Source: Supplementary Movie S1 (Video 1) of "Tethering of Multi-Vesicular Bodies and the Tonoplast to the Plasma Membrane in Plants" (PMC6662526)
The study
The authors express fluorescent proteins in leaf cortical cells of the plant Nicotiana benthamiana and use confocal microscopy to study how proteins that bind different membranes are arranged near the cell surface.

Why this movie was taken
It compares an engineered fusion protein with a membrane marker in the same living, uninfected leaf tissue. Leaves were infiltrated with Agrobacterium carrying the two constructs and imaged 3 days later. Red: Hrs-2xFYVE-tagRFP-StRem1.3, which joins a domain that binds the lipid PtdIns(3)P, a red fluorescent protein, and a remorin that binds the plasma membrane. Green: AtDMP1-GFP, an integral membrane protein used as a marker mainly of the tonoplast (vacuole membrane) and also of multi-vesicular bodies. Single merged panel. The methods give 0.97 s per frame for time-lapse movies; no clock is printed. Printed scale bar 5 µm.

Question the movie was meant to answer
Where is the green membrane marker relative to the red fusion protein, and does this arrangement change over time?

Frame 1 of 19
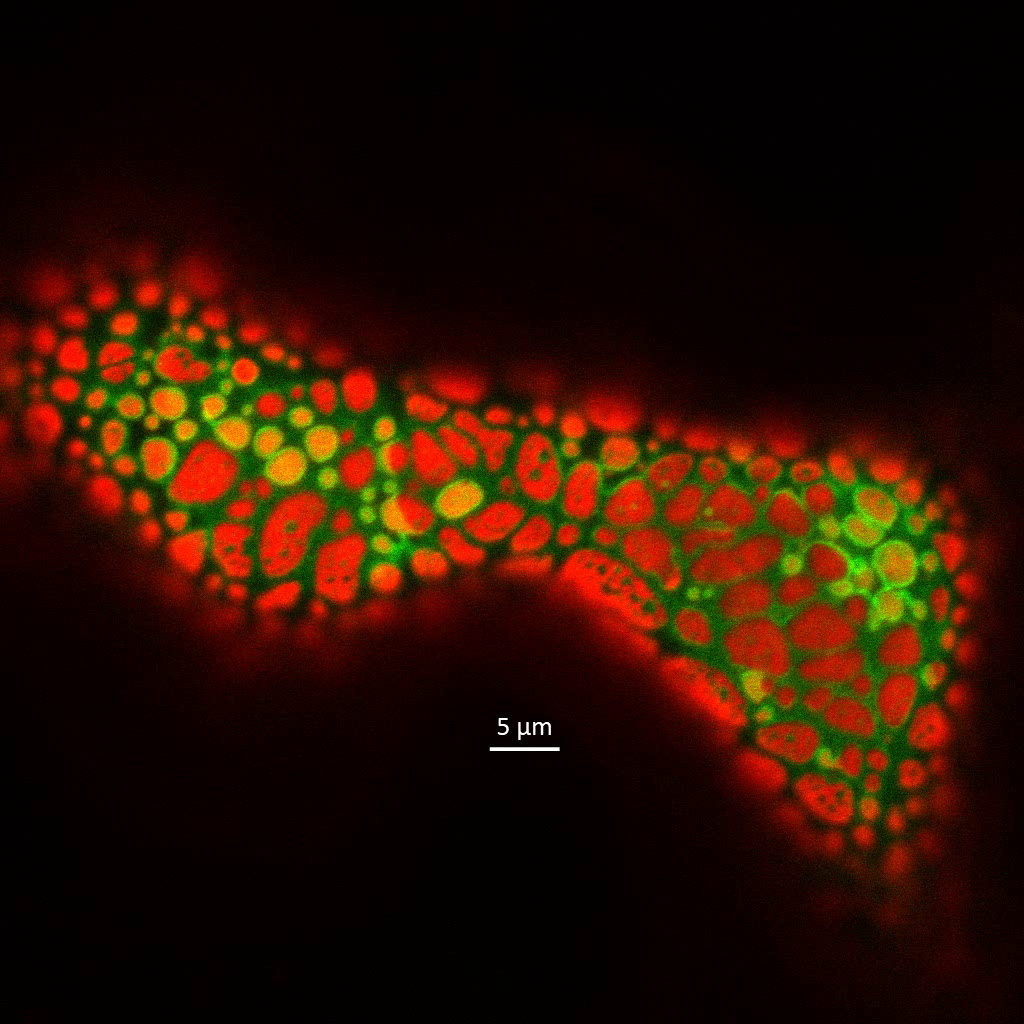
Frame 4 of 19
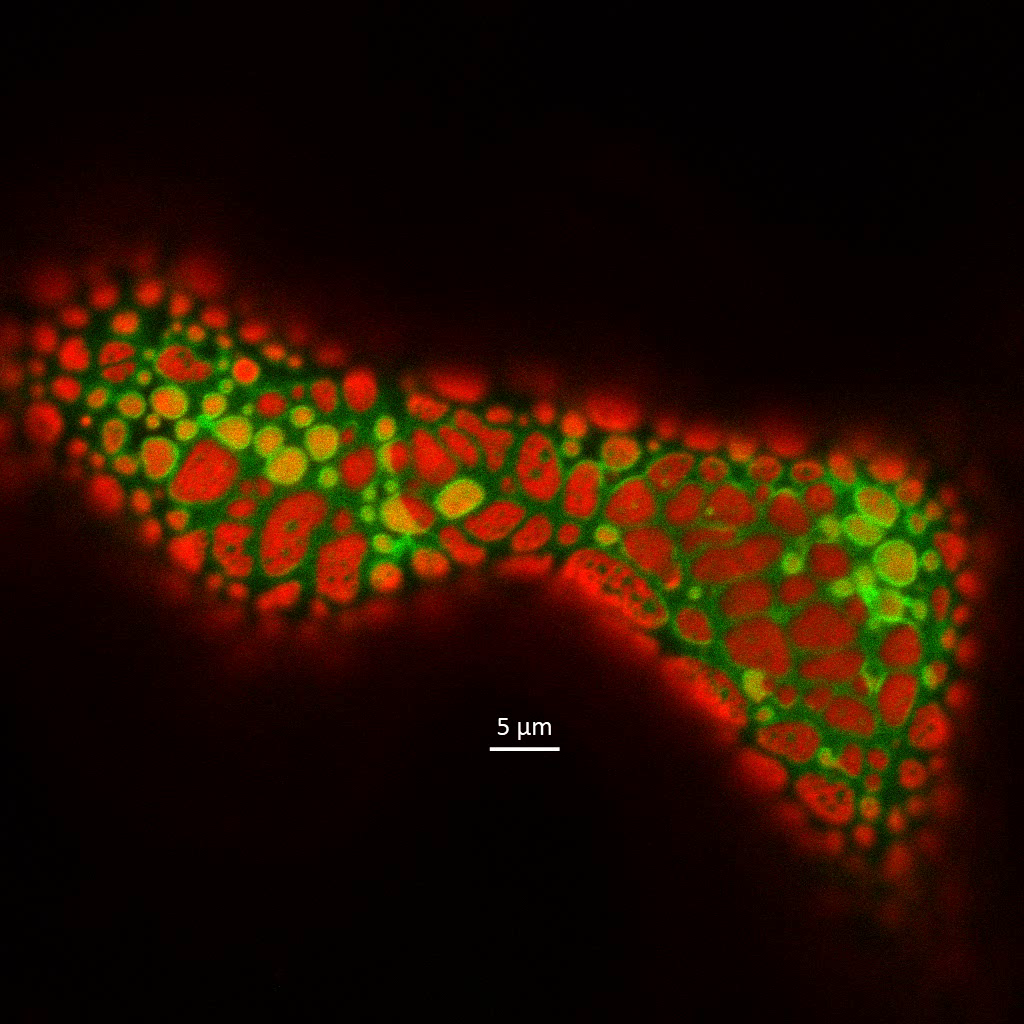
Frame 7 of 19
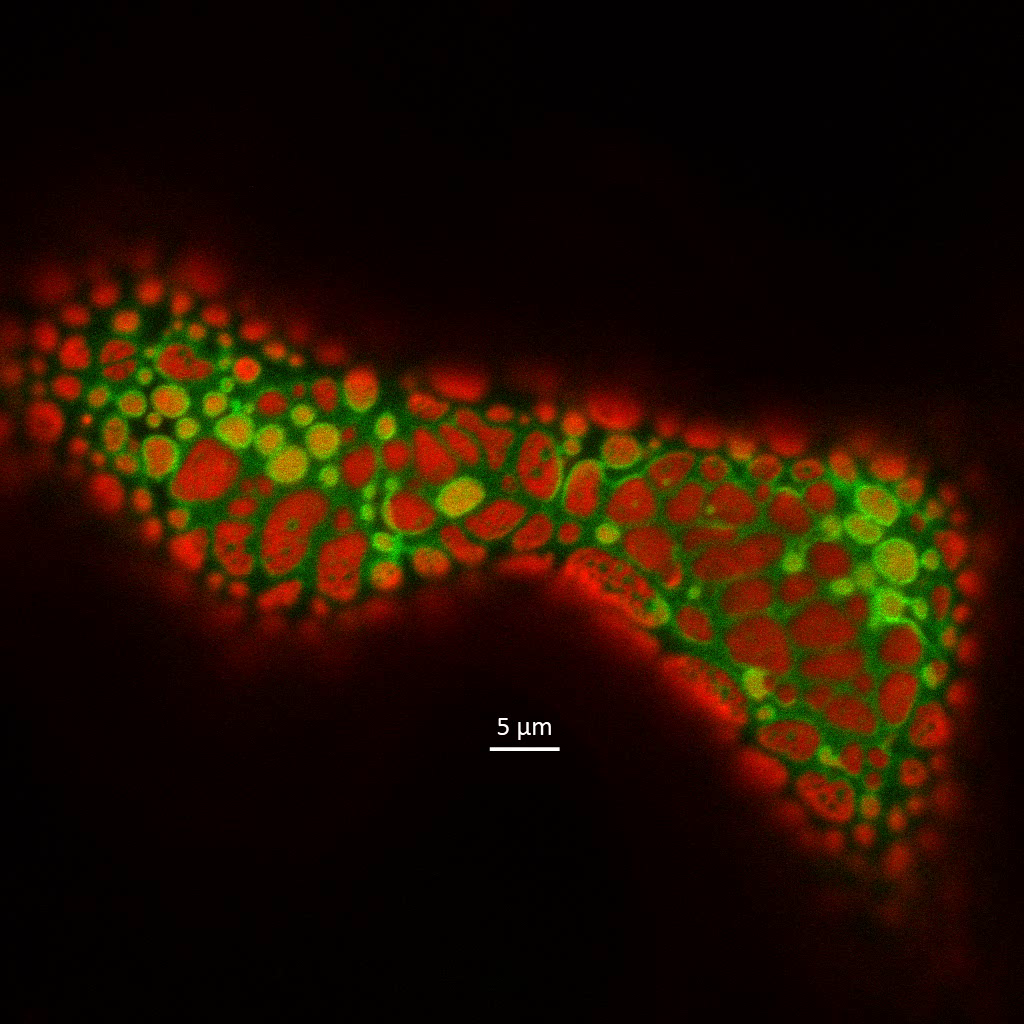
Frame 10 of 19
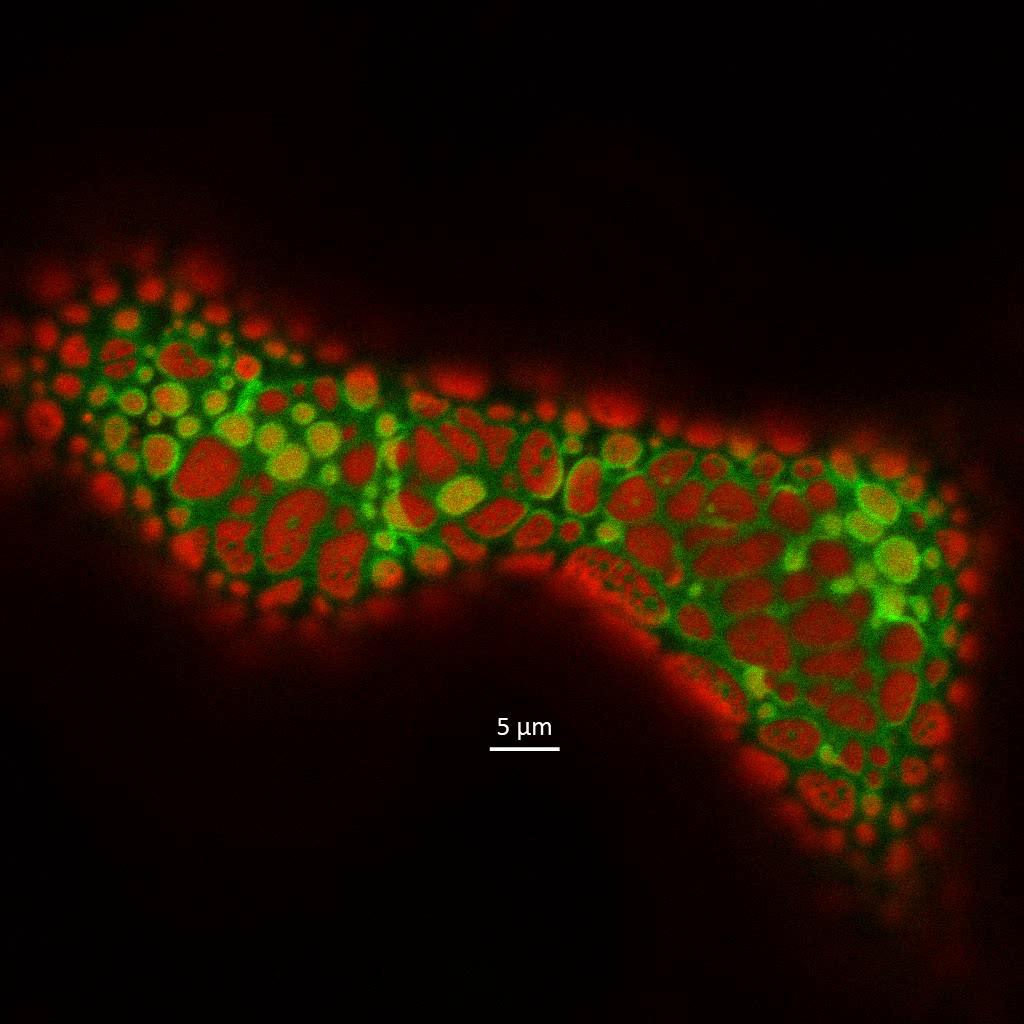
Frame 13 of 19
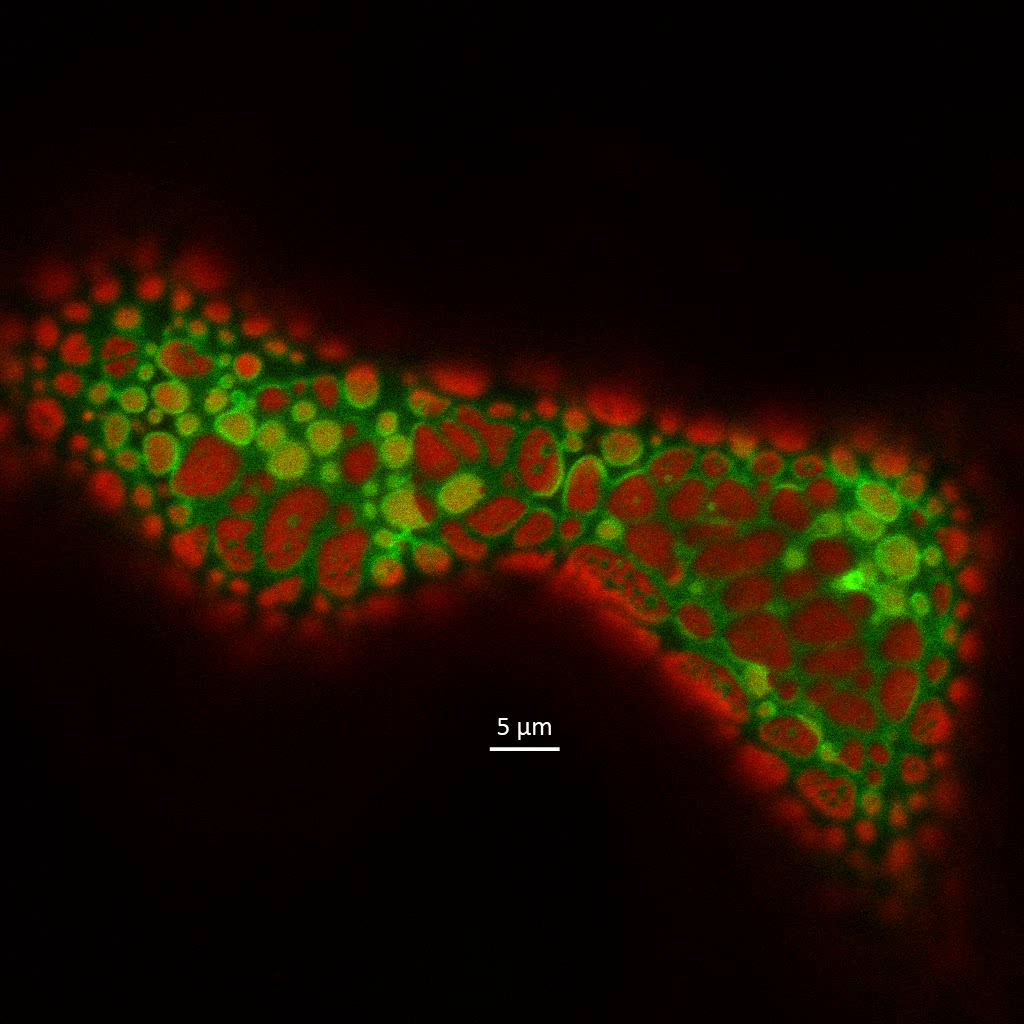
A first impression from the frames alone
AtDMP1 fills a fixed platform gradually behind a sharp front but is lost from most of it within one frame. In the frames, the labelled part grows to frame 6, is reduced to a crescent at frame 7, then re-advances over several seconds to fill the patch by frame 16, while the fusion outline holds. Free diffusion of a membrane protein should blur such a border over seconds (established expectation), so a real membrane edge or phase barrier is likely. Inference: slow cooperative zipping by many weak FYVE-PtdIns(3)P bonds, followed by abrupt peeling under pull or a rupture or fusion event.

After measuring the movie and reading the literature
Green membrane edge creeps, then snaps back
In one leaf cell, the edge of a bright membrane compartment creeps across two neighbouring fixed tether patches, disappears from most of both between two frames, and creeps forward again, but other patches also show sudden gains and slower losses, so slow-on, fast-off is not shown to be a rule.

Limits first. The cause and the moving compartment's identity are untested: there is one optical plane, no MVB-specific marker and no cytosol channel. The other two movies are z-scans. Two tests of wider claims, run on 206 patches, did not establish them.

What is seen is real but local: one event in two neighbouring patches. The AtDMP1-GFP part of the divided patch covers 43% in frame 1 and about two thirds by frames 5-6, drops to 8% in frame 7 and fills the patch by frame 16. Its neighbour goes from 66% to zero in the same interval and is full by frame 11. The border is about as sharp as the image resolves and does not steadily broaden, while the red outline stays put. Bleaching is smooth and no frame is duplicated; the change is local.

Slow gain and fast loss is not a rule. At the middle threshold 5 of 7 losses but 2 of 10 gains take one interval (p=0.058); at the other two thresholds p is 0.16 and 0.55. The lean is towards faster loss, so the first reader's idea is not excluded. But patches 124 and 193 gain in one interval and oval 100 loses over several frames at all thresholds. The clock is also doubtful: Figure 3B's 60 s suggests about 3.3 s per frame, so 'one frame' may be three seconds.

A freely diffusing membrane protein should not hold such an edge for tens of seconds (established expectation), so a border between two membranes is likely. The authors read dark patches as tonoplast-tethered and bright ringed ones as MVB-tethered. A mobile AtDMP1-rich compartment under the patches is my best reading (inferred, about 55%). I lowered it because only one near pair changed together (shuffle p 0.06-0.21), nine other near patches did not change, and continuity across the gap is not shown. AtDMP1-GFP itself induces bulbs, tubules and sheets in this host, so the body need not be an MVB. Cytoskeleton near patches is reported, but not with this front.

The paper already marks this exact patch as dynamically associated and shows it filling. Its snapshots skip the crescent stage. What remains new is small: the sudden reset, front measurements and the census. A confirmed frame interval, z-stacks, a cytosol channel and an MVB marker would decide it.

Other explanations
1. First reader: slow FYVE-PtdIns(3)P zipping, abrupt peeling. About 18%. For: 111 and 73; losses lean faster at all thresholds (5/7 v 2/10 at 85, p=0.058). Against: one-interval gains 124 and 193, multi-frame loss 100; p 0.06-0.55; 111 and 73 lose marker together.
2. Tonoplast snaps onto the PM and excludes the marker, then slowly yields. About 15%, overlaps the best reading. For: paper's reading of dark patches. Against: no view of the tonoplast or gap height.
3. Local z-shift of the green layer. About 8%. For: single plane; the 9 near patches that stay unchanged do not speak against a very local shift. Against: lateral front motion, no global focus jump.
4. Abrupt rupture or fusion. About 3%; no direct evidence, front re-advances at once.
5. Splice, bleaching or threshold artefact. Under 1%.

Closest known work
Nearest: PMC6662526 (opened, passages and figures): same cell and patch, dynamic association named and filling shown. Left as new: the sudden reset, the front measurements and the event census.
PMC3438137 (opened, passages): AtDMP1-eGFP in N. benthamiana makes bulbs, tubules and vacuolar sheets and TPK1 is largely excluded from bulbs; no PM tether or front kinetics in the passages read.
PMC4411111 (opened, passages): bulbs, sheets and strands of the vacuole highly dynamic; no tether patches.
PMC1190192 (opened, passages): bright mobile tonoplast spheres attached to the peripheral tonoplast; no tethers.
PMC6547045 (opened, passages): companion ER-PM tethering with kymographs; different organelle.
PMC8129001, PMC7351846 (not opened): model-membrane adhesion. Searches in checks returned no closer match in titles and openings.

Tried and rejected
Splice or dropped frame: no sign. Global focus jump: no sign. Drift: corrected. Threshold: no effect on 111, 73, 100, but the event census does depend on it. General slow-gain, fast-loss rule: a lean, not established, p 0.06-0.55. Shared movement of neighbours as a general feature: not established, 1 pair, p 0.06-0.21. One continuous front across the gap: not shown. Abrupt tether loss: no outline change or abrupt red drop. Red enrichment under green: changes sign between patches and frames, not used. Scale: automatic bar readings failed (51 px, a check, probably the text; none); about 69 px per 5 µm is read from the a check picture.

